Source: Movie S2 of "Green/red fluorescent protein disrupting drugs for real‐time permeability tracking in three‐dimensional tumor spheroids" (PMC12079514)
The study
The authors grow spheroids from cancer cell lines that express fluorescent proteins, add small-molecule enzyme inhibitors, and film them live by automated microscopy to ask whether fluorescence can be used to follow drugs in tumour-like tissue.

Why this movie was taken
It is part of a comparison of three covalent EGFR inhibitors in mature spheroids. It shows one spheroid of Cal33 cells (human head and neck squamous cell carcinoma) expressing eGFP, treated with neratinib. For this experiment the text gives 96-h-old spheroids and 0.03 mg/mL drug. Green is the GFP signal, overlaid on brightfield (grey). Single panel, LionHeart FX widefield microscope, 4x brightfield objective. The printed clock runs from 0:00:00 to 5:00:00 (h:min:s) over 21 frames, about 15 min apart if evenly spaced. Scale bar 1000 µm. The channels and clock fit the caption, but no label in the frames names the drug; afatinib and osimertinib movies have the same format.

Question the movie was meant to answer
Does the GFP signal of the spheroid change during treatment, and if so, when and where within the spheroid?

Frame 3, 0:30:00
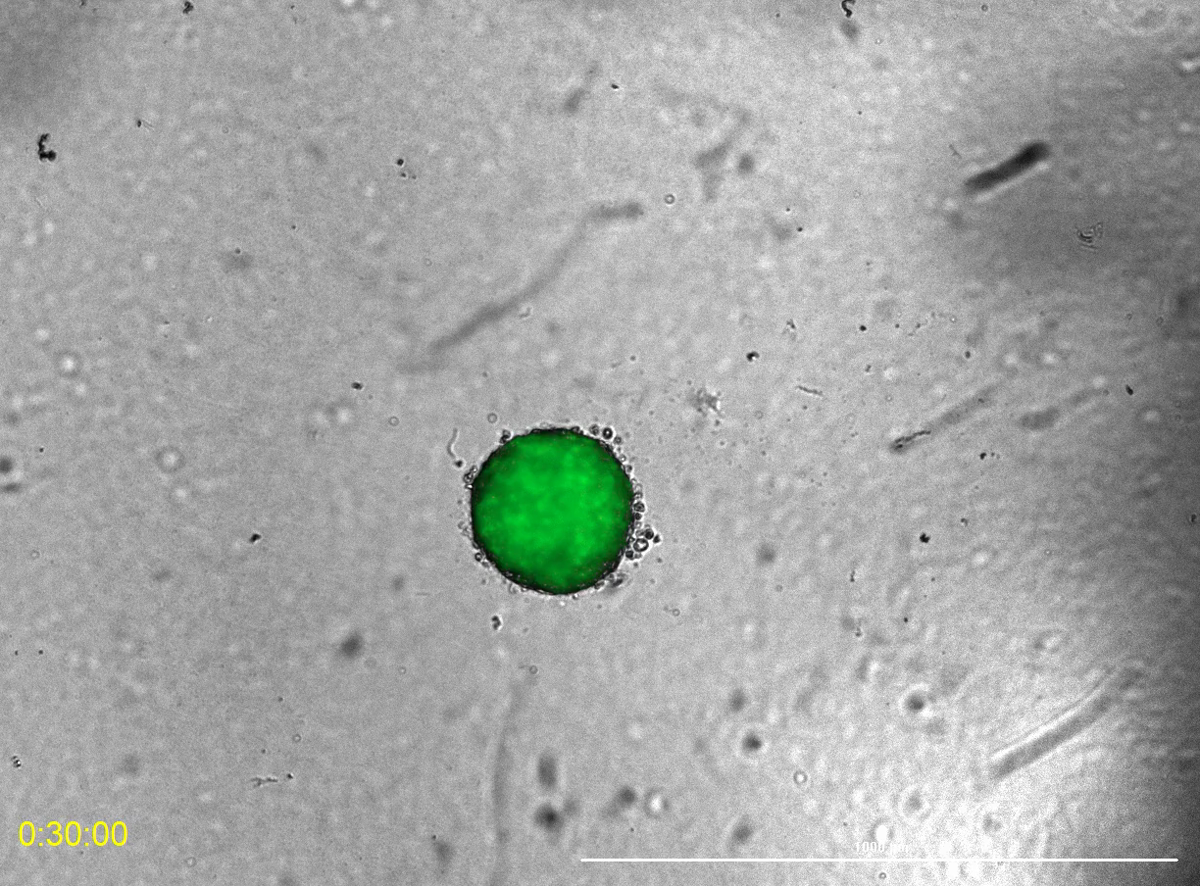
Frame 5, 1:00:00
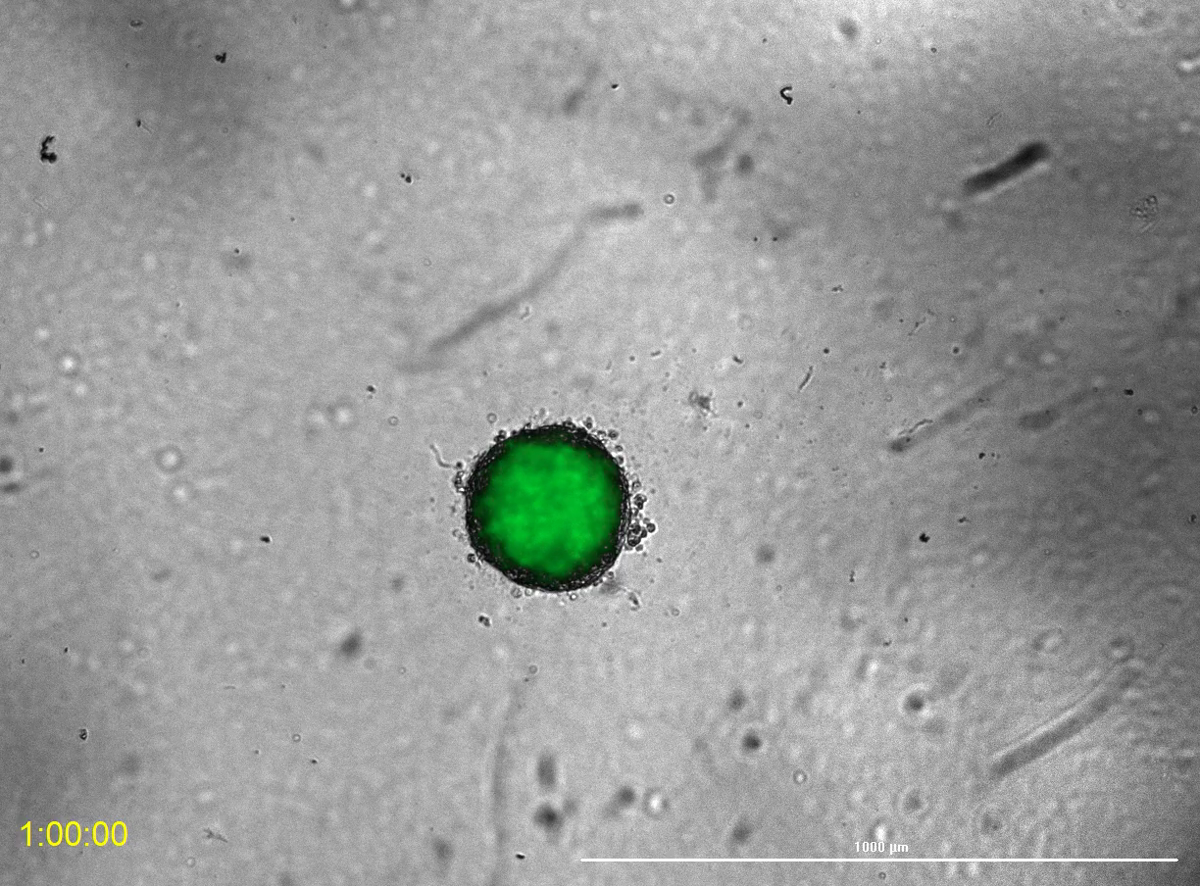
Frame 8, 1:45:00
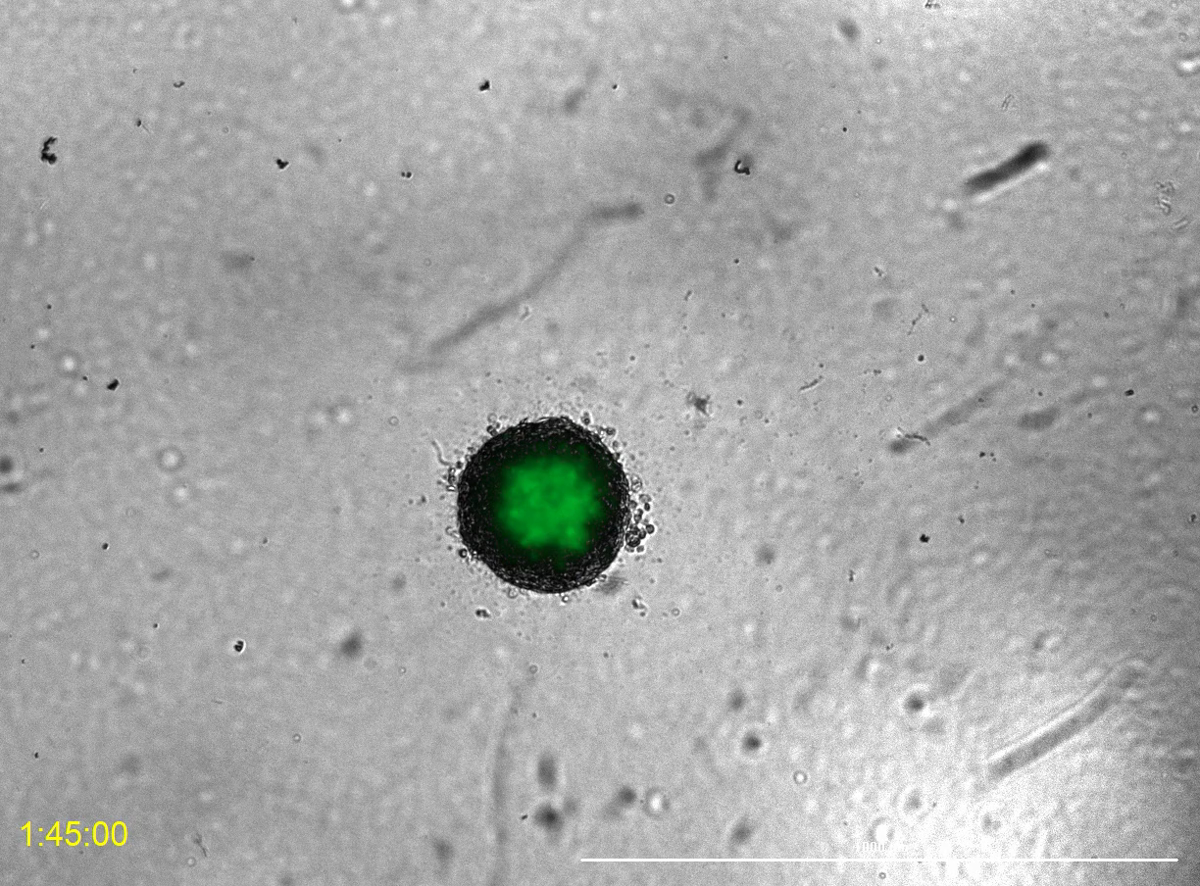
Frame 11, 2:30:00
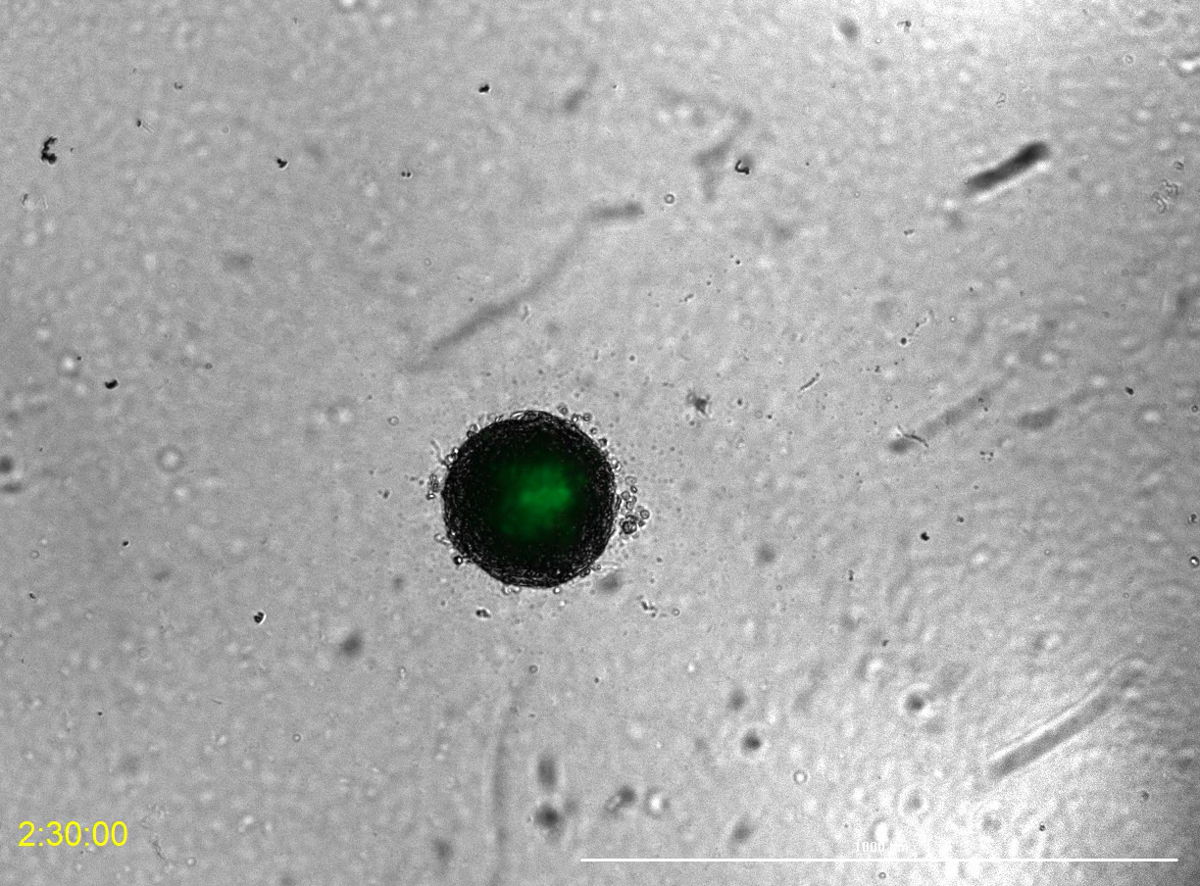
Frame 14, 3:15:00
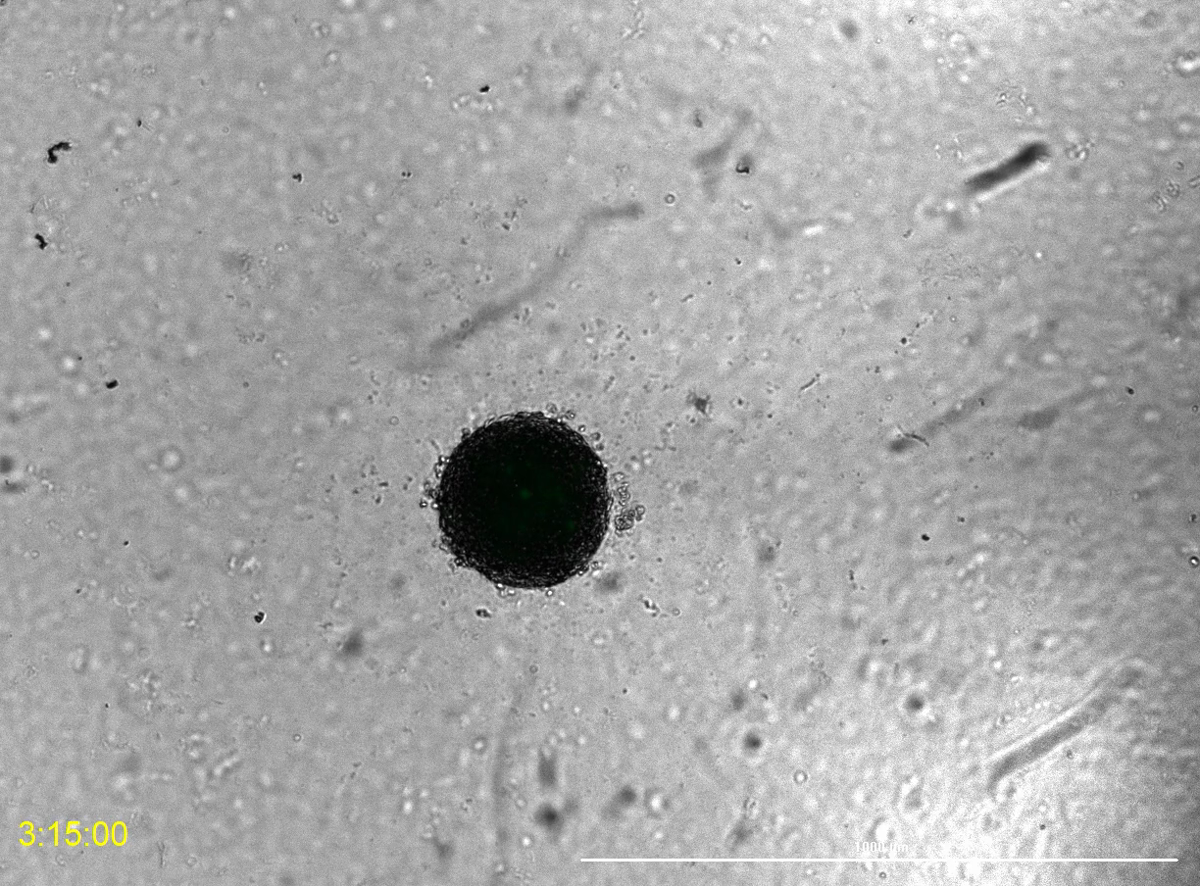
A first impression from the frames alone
The inward front of eGFP loss follows the timing of a diffusion-limited shrinking core. Frames: loss starts at the rim at 0:30. The bright core is about 230 µm across at 1:00, 155 µm at 1:45, 95 µm at 2:30 and nearly gone by 3:15. Established: when a sphere's outer layers must saturate before inner ones receive a solute, elapsed time scales as 1-3x²+2x³, where x is core radius over total radius. My calculation from these diameters gives about 0.11, 0.45, 0.75 and 1.0 at equal 45-min steps, so roughly linear in time. The apparent constant speed (about 1 µm/min) may therefore be diffusion slowing with depth, offset by shrinking inner layers. Inference: cells soak up drug, perhaps by covalent or lysosomal trapping, and fail soon after. A cell-to-cell death wave would also keep a steady speed, but it would more likely start at one point than around the whole rim. Extrapolated onset (about 0:40) is later than the observed 0:30, so the fit is not perfect.

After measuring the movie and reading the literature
Green loss closes inward; timing law not shown
In one neratinib-treated tumour spheroid the green signal goes out from the rim inwards over about two and a half hours, as the authors already report, but the boundary speeds up as it moves in and the diffusion timing law proposed by the first reader is not supported.

Tests the claim needs but cannot have here: spheroids of several sizes, several doses, and an image of the drug itself. The test that could be run, the radius in every frame, came out against it.

What is seen is a real inward front. In the one Cal33 spheroid filmed with neratinib, half of the green signal is gone at about 29 min near the rim and 154 min at the centre, rim before centre by over an hour in 12 of 12 sectors. Of four independent movies, three show no front and one, neratinib on a different cell line, shows a weak one.

What is not supported is the timing law. The shrinking-core function should rise in a straight line; it starts slowly and steepens. The edge moves at about 0.6 and later 1.0 µm/min, so constant speed is only an average. The sphere law beats constant speed in four of eight measures of the same spheroid, and loses to area-linear loss in seven. It does beat constant speed in 9-12 of 12 sectors on arrival times, a point in its favour. Synthetic tests recover a sphere law in 10 of 12 cases but constant speed in only 8 of 12, so the fits cannot name the true law.

The movie is also a widefield projection. The centre stays brighter than any evenly thickening dark shell allows in my model, and dimmer than a cylinder. The visible diameter is thus not a clean spherical radius.

The likely biology is ordinary. In flat culture neratinib removes most Cal33 GFP within an hour, about the pace of the spheroid rim (Fig 2b); the centre is late because drug arrives late. Afatinib acts slowly even in flat culture, so its drug can even out before the signal falls. Two facts sit badly with this: osimertinib is fast in flat culture but makes no front, and afatinib works sooner in the spheroid than in flat culture. Uptake or trapping as the cause of delay is inferred from other drugs, not tested. A death wave is unlikely, given the symmetric start and low speed, but no death marker was filmed; rim-cell sensitivity stays open.

The source paper already reports the 'shrinking ring' and plots radial profiles. What is left is a description of one spheroid's acceleration, too little to establish a law.

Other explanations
1. Pure diffusion-limited shrinking core (reader). For: beats constant speed on arrival times (9-12 of 12 sectors). Against: slow start where the law demands a fast one; loses to 1-x² in 7 of 8 measures; fitted onset 42-44 min against visible loss at 30 min. 10% as the sole law.

2. Diffusion without saturable binding, GFP lost above a drug threshold. For: threshold 0.5 fits within 3.0 min on 5 of 8 measures. Against: 10.2, 5.9 and 5.3 min on the other three, and the implied diffusion is slow. Not separable here from the best explanation; counted inside it as effective diffusion.

3. Cell-to-cell death wave. For: constant speed beats the sphere law in 4 of 8 measures. Against: symmetric rim start, acceleration, and 0.6-1.0 µm/min against 5.5 µm/min for ferroptotic waves in another cell type. No death marker. 5%.

4. Even drug entry with more sensitive rim cells. For: not excluded without drug imaging. Against: no such rim-first order with afatinib or osimertinib (1 spheroid each). 12%.

5. Optical artefact alone. Distorts the law, but does not explain 12 of 12 sectors rim-first with a flat afatinib control. 3%.

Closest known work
Nearest: PMC12079514 (source, opened). Same spheroids, same inward ring and radial profiles. Left over: only the front's acceleration and the failure of the proposed law, in one spheroid.

PMC2228074 (opened, passages): basic DNA intercalator slowed in multicellular membranes by lysosomal sequestration; reaction-diffusion with reversible uptake fits, and many parameter sets fit. Same principle; planar, another drug, no GFP.

PMC2361369 (opened, passages): endosomal trapping and penetration of doxorubicin and mitoxantrone in multicellular layers. Same principle.

PMC9090802 (opened, passages): modelled antibody-conjugate penetration of spheroids, set by binding and Thiele modulus. Macromolecule.

PMC11639682 (opened, passages): ferroptotic trigger waves, the rival.

PMC6921012 (search result only): lysosomal sequestration of kinase inhibitors. My searches found no shrinking-core fit to neratinib or GFP loss; they were limited to titles and abstracts.

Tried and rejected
Six simple laws, free diffusion at four thresholds and two three-parameter fits, on five edge definitions and three arrival-time levels: no law wins on all.

Positive control: synthetic spheroids through the same pipeline. Sphere-law input was returned as sphere law in 10 of 12 tests (6 optical settings, 2 measures), otherwise as constant speed (1) or 1-x² (1). This speaks against a hidden sphere law in the real data; the two failures need strong attenuation, where the centre would dim far earlier than seen. Constant-speed input was returned correctly in only 8 of 12 (1-x² in 3, sphere in 1), so I do not claim 1-x² as the true law and constant speed is not firmly excluded by fits.

My first geometry comparison treated the half-height edge as the true core radius and overstated the mismatch; the corrected comparison is smaller but remains.

A first fitting script failed on a root bracket and was replaced. S7 was not used as a size test because cell line, reporter and interval differ.

